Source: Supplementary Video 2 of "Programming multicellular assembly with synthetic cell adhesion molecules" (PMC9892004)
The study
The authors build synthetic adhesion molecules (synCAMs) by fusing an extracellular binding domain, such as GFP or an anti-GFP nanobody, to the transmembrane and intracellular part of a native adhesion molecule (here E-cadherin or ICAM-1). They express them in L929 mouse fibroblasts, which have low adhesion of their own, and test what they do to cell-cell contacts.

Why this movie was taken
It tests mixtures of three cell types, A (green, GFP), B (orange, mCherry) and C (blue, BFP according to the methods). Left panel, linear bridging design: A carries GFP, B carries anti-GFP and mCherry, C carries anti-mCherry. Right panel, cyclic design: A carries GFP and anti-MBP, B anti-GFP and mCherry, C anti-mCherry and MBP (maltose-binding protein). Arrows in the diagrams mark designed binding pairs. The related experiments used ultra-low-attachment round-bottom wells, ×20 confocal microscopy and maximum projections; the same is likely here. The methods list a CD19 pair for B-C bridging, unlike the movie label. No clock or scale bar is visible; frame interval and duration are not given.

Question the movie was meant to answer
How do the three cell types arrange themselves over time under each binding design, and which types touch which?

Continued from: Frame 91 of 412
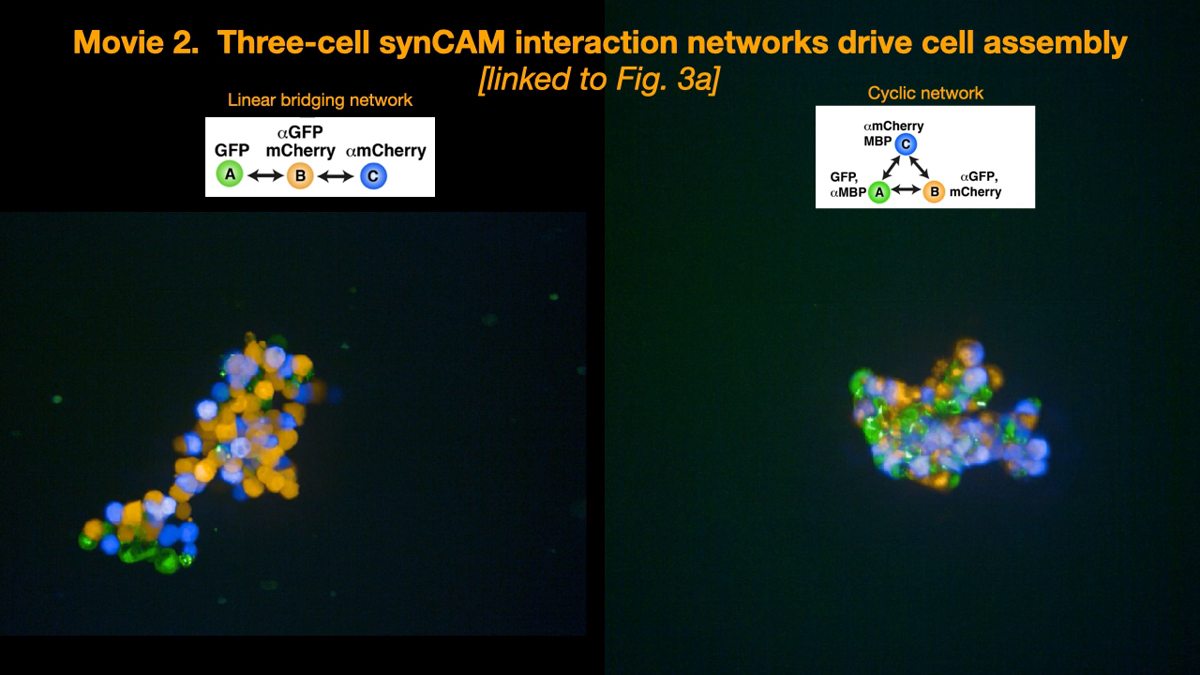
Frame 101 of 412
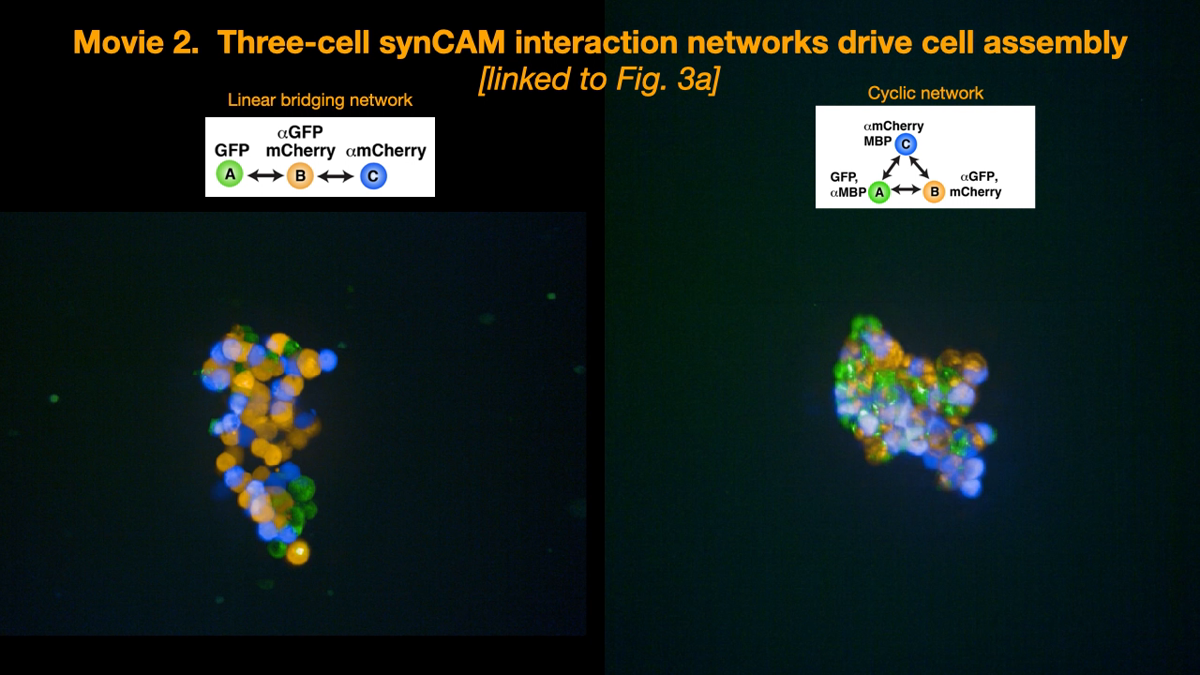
In the linear mixture, the lower group has swung in beneath the middle cluster like a hinged piece, its contacts holding as it turned. The A-B pair still marks its free tip, and the A cells still line one flank beside B. C cells on the inner edge now face the B cells of the middle cluster across a narrow gap, where new mCherry bonds could form if they touch. The C near the top is back in focus, capping its B, which supports the earlier guess that it was captured.

The middle cluster looks looser, with gaps among B cells that have few partners and stay round, so the compaction I described at frame 91 was probably partly tilt and overlap.

The cyclic aggregate has largely filled its cleft, leaving a broad mixed body with two short projections. Bright GFP patches lie among B and C cells, consistent with contacts closing between unlike neighbours, though rotation may exaggerate this.

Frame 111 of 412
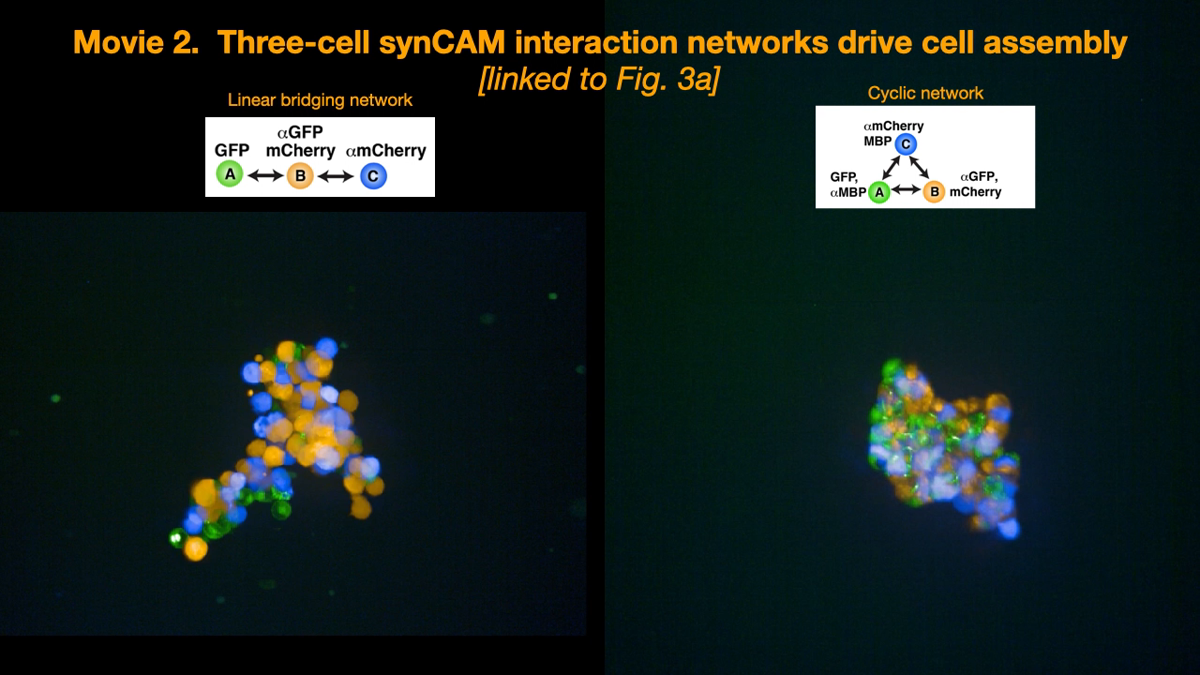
In the linear mixture, the lower group has swung outward again as an arm while its base stays attached, so the joint is flexible but holds load. C cells at that base lie directly beside B cells of the middle cluster, so mCherry bonds are the likely anchor, though I can't tell old contacts from new ones. The A-B pair still marks the tip, and A cells still line one flank, with one round A hanging by a small contact.

The gaps in the middle cluster have closed into a dense B-C core, consistent with cortical tension acting through B-C bonds, although overlap exaggerates the packing. A small C-and-B branch now projects from its side, probably cells that were out of focus. Its outermost B cells remain round, as expected without a B-B pair.

The cyclic aggregate has become blockier: the notch between its two side projections is shallower, while its A-rich and C-tipped corners persist. This fits continued compaction better than rotation alone, with GFP bright among neighbouring C cells.

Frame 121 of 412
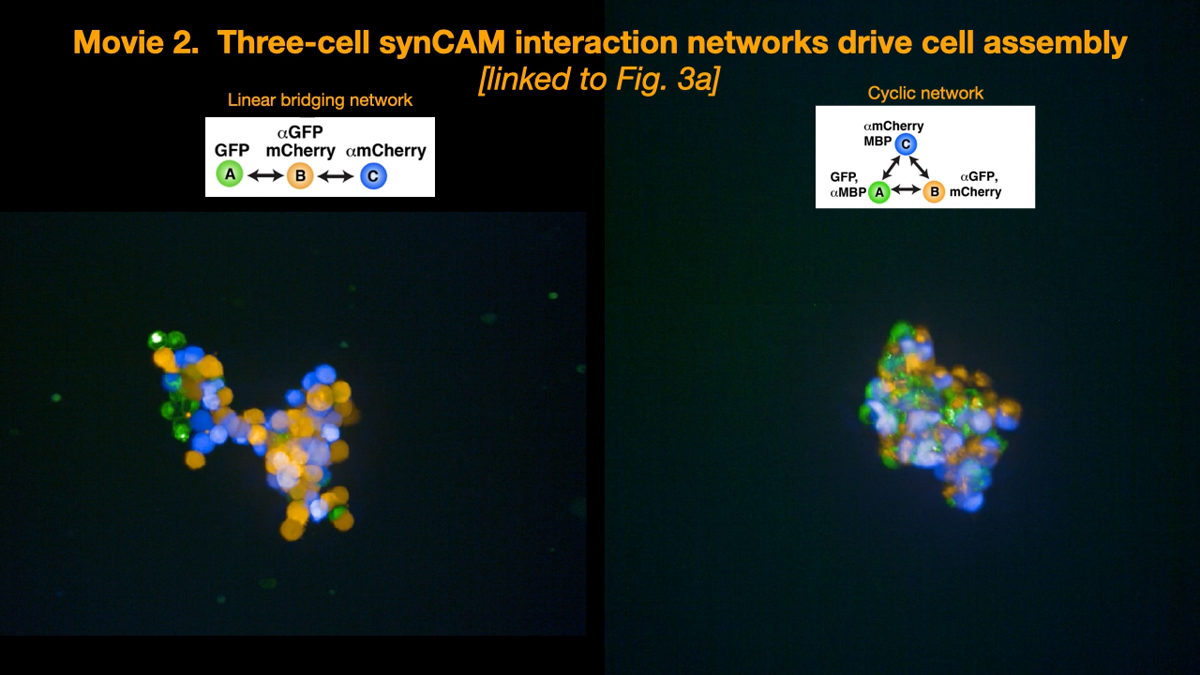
In the linear mixture, the arm has swung through roughly a right angle about its attachment, probably carried by flow or uneven pull at its base, and its bonds held. The B near its tip, the bright A and the flanking row of A cells keep their relative places, so the arm turned almost as one body. Only a slim neck of closely packed B and C cells now joins it to the core, so mCherry/anti-mCherry contacts there probably take most of the strain.

A second round A now sits beside the tip A, above C cells. Neither neighbour is a designed partner, so it is probably held by a B cell hidden beneath it, or only resting there. On the core's side branch, an A lies wedged and flattened between two B cells, as anti-GFP/GFP bridging predicts; it may have been out of focus before. B cells at free ends stay round.

The cyclic aggregate has turned slightly and drawn in a little, keeping its A-rich and C-tipped corners. It remains mixed and shows no comparable thin hinge.

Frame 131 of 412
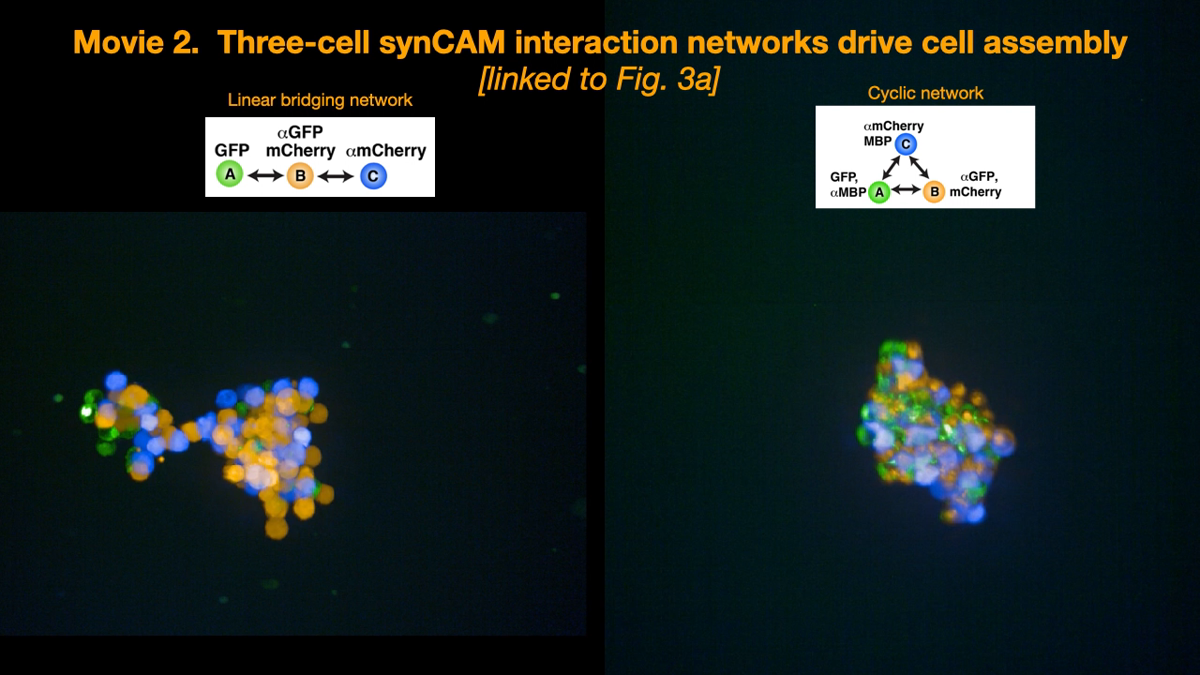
In the linear mixture, the aggregate is pulling into two compact masses, leaving the neck between them to carry the strain. The neck has thinned to a nearly single-file chain in which B and C alternate. That order is what mCherry/anti-mCherry bonds should hold under load, while contacts without a designed pair probably slipped apart. It resembles the slim tether that seemed to part at frame 71, so it may be the next weak point.

The arm has folded into a rounded lobe with A cells still mostly along its outer side. The bright A and its companion now both lie against the lobe's B-containing edge, which supports B as their anchor. The core's branches have drawn in, and the wedged A is now partly covered by a C. Cortical tension through parallel B-C contacts probably drives this, though tilt adds overlap.

The cyclic aggregate barely changes, staying whole and mixed with its two corners in place, so its broader contacts appear more stable.

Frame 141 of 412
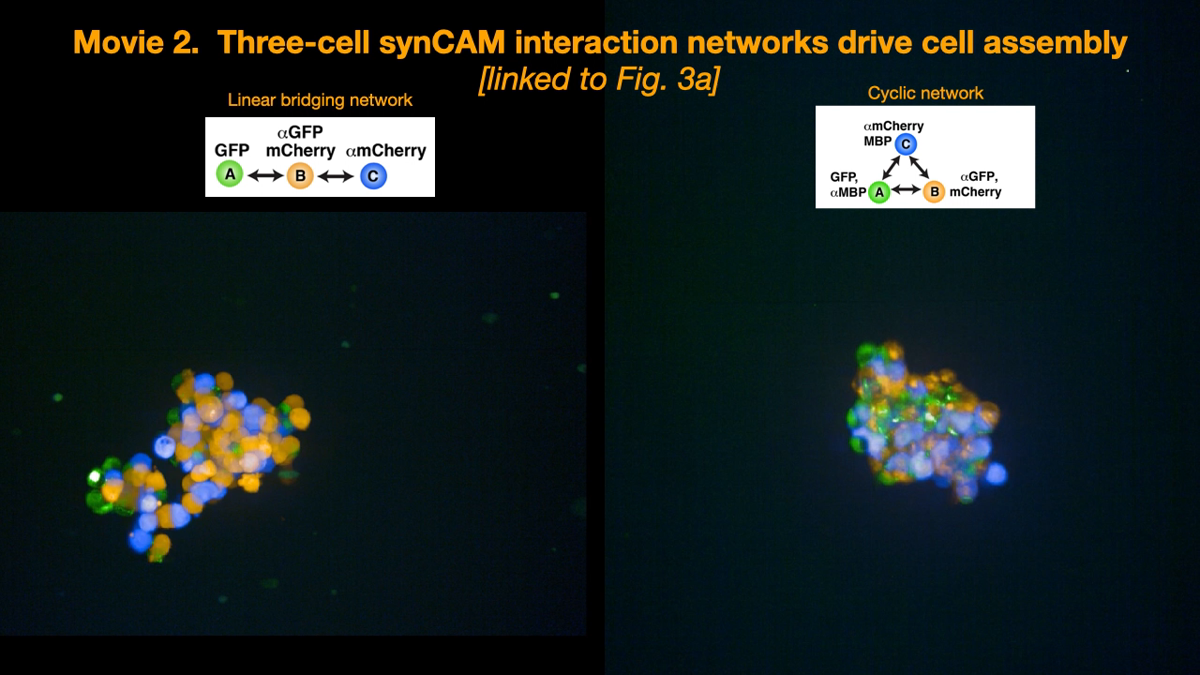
In the linear mixture, the neck I flagged as the next weak point has held while the core turned roughly a quarter-turn about it. The chain keeps its alternating B-C-B-C order with broad, flat B-C faces, so mCherry/anti-mCherry contacts can apparently act as a hinge without exchanging partners. Flow or uneven cortical pull could have driven the turn.

The turn has folded the core back toward the lobe. A round C on the core now faces a lobe B across a narrow gap; contact there could add a second link beside the chain. The core's protruding B cells have swung to its side, and the A wedged beside B seems to have travelled with them. Other A cells sit at the core's rim, while the lobe's A cells still cluster outside its B cells.

The cyclic aggregate has turned slightly and rounded its outline. It stays mixed and cohesive, with A cells at one corner and a round C projecting at another, so little has changed in its organisation.

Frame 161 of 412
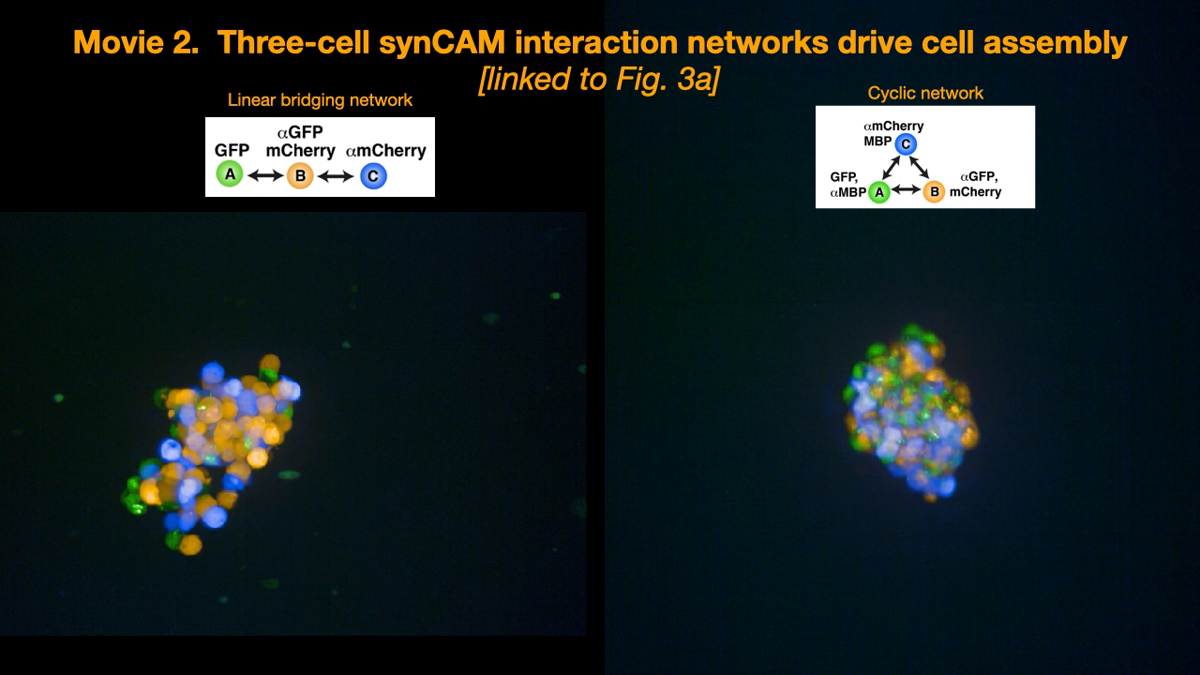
In the linear mixture, the lobe has folded up against the core and closed the gap I flagged, so the aggregate is now held at two places. The round C at the core's edge now lies against the lobe's B and C cells; new mCherry/anti-mCherry bonds with a lobe B probably hold it, though the exact contact is overlapped. The B-C chain still spans the other side, leaving a small hole between. This parallel link should relieve the chain of strain, and cortical tension may then shrink the hole.

A cells still cluster outside the lobe's B cells. An A-B pair hangs at the lobe's lower end, and another caps the core, each with a round outer B. The very bright A no longer stands out, probably turned or out of focus.

The cyclic aggregate changed mainly late in the interval, drawing its corners into a smoother oval that stays thoroughly mixed. Rotation contributes, but the rounding fits tension acting through many unlike contacts.

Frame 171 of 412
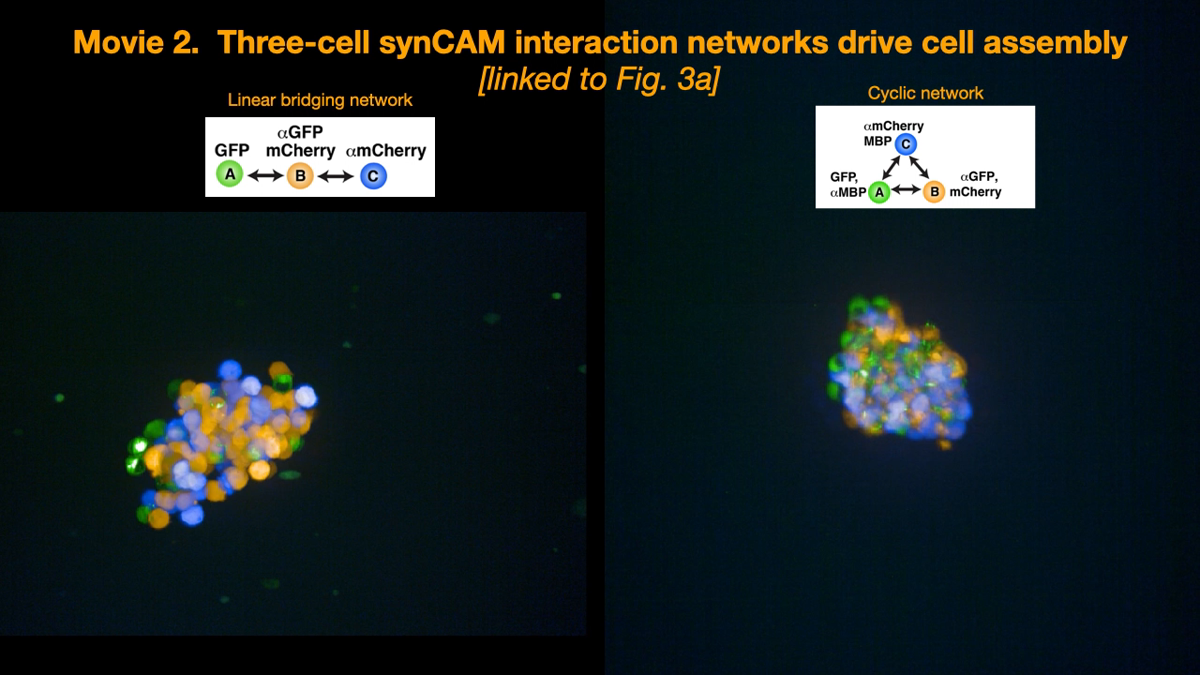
In the linear mixture, the second link I described at frame 161 has helped zip the lobe onto the core. The small hole has shrunk to a sliver beside the B-C chain, which still shows as the lower edge, and one elongated B-C mass replaces the two parts joined by a chain. Cortical tension acting through parallel mCherry/anti-mCherry bonds probably draws the gap shut, though tilt could also narrow it. The very bright A is back at the lobe's flank beside another A, supporting the idea that it had only turned or left focus. Most visible A cells still sit at the margin, including the A-B pairs at opposite ends, as expected when only B can hold them.

The cyclic aggregate has turned as one body. Its C-rich end has drawn into a broader edge, while the A-capped knob, with B and C cells beneath it, stands out beside a notch. The smooth oval at frame 161 therefore partly reflected viewing angle. The types remain mixed, with bright GFP spots between B and C cells.

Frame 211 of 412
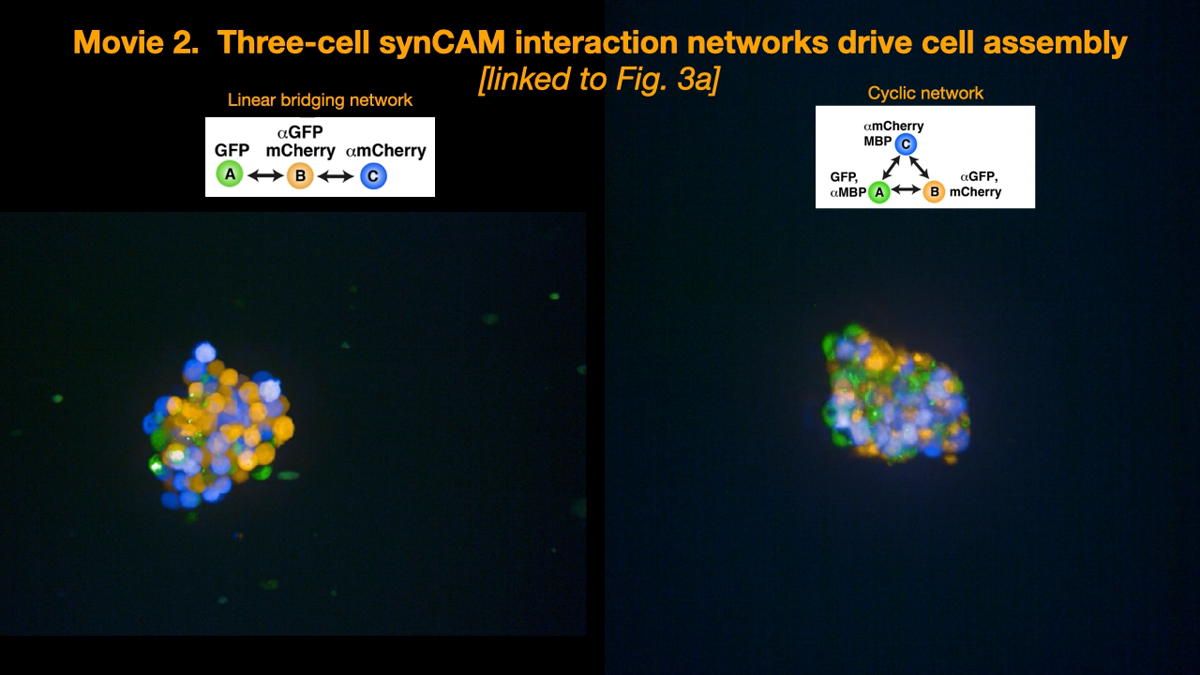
In the linear mixture, the elongated aggregate has rounded into a compact mass, its length falling from about 1.7 to 1.2 times its width. The lower tail shortened first; the largest change came by frame 201, when the upper A-B cap lay tucked against the main body and the projected area dropped by about an eighth. With few weak necks left, cortical tension can act through many parallel A-B and B-C contacts, which probably shortens the long axis. The mass also rocked back and forth by 20 to 35 degrees in plane, so tilt may account for some of the smaller outline.

B cells now crowd the middle, while A cells and many C cells lie at the edge, including a C-rich end and a projecting C pair. This fits B as the only shared partner, though B is also the commonest type. Sorting is incomplete: C cells remain inside and B cells still reach the rim. One very bright A now overlaps the mass while its companion stays outside it.

The cyclic aggregate swung back and forth with its A-capped corner and neighbouring B cells intact. Its outline area hardly changed, its notch is shallower, and the three types remain mixed.

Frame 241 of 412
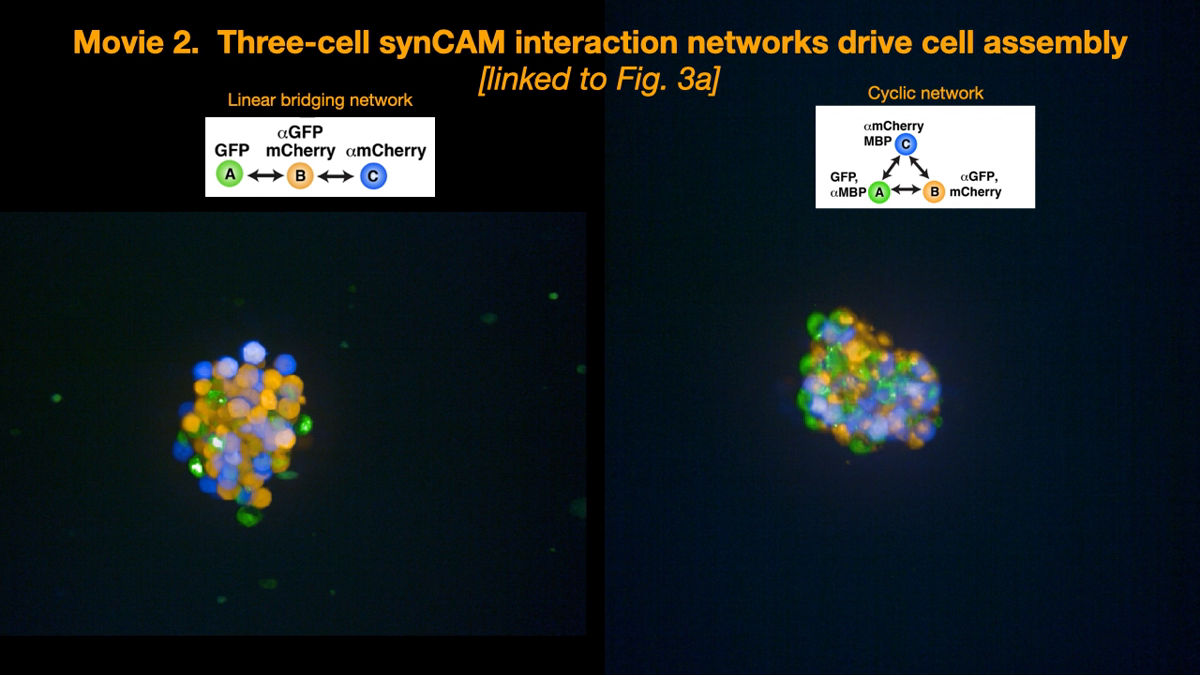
In the linear mixture, the aggregate is mostly rolling as a bound body, with little sign of new sorting. The two very bright A cells keep their places, one overlapping the mass and one at its edge, while the outline changes around them. An A-B tip came into view at the lower end early on, probably including the dim A just outside the mass at frame 211. That A now hangs round from the terminal B, as expected for a cell with only one kind of partner. The mass is slightly longer again, about 1.3 times its width, but its projected area has not grown. The compact state has therefore mostly lasted, with tilt explaining the small change in outline.

B cells still fill much of the middle, with several C cells capping the upper end and A cells mainly at the flanks, though some C cells overlie the center.

The cyclic aggregate swung away and back again, and its notch has reopened beside the A-capped corner. Its shallower notch at frame 211 was therefore probably not lasting compaction. All three types remain mixed, with cell borders harder to separate than in the linear mass, consistent with closer packing or more overlap.

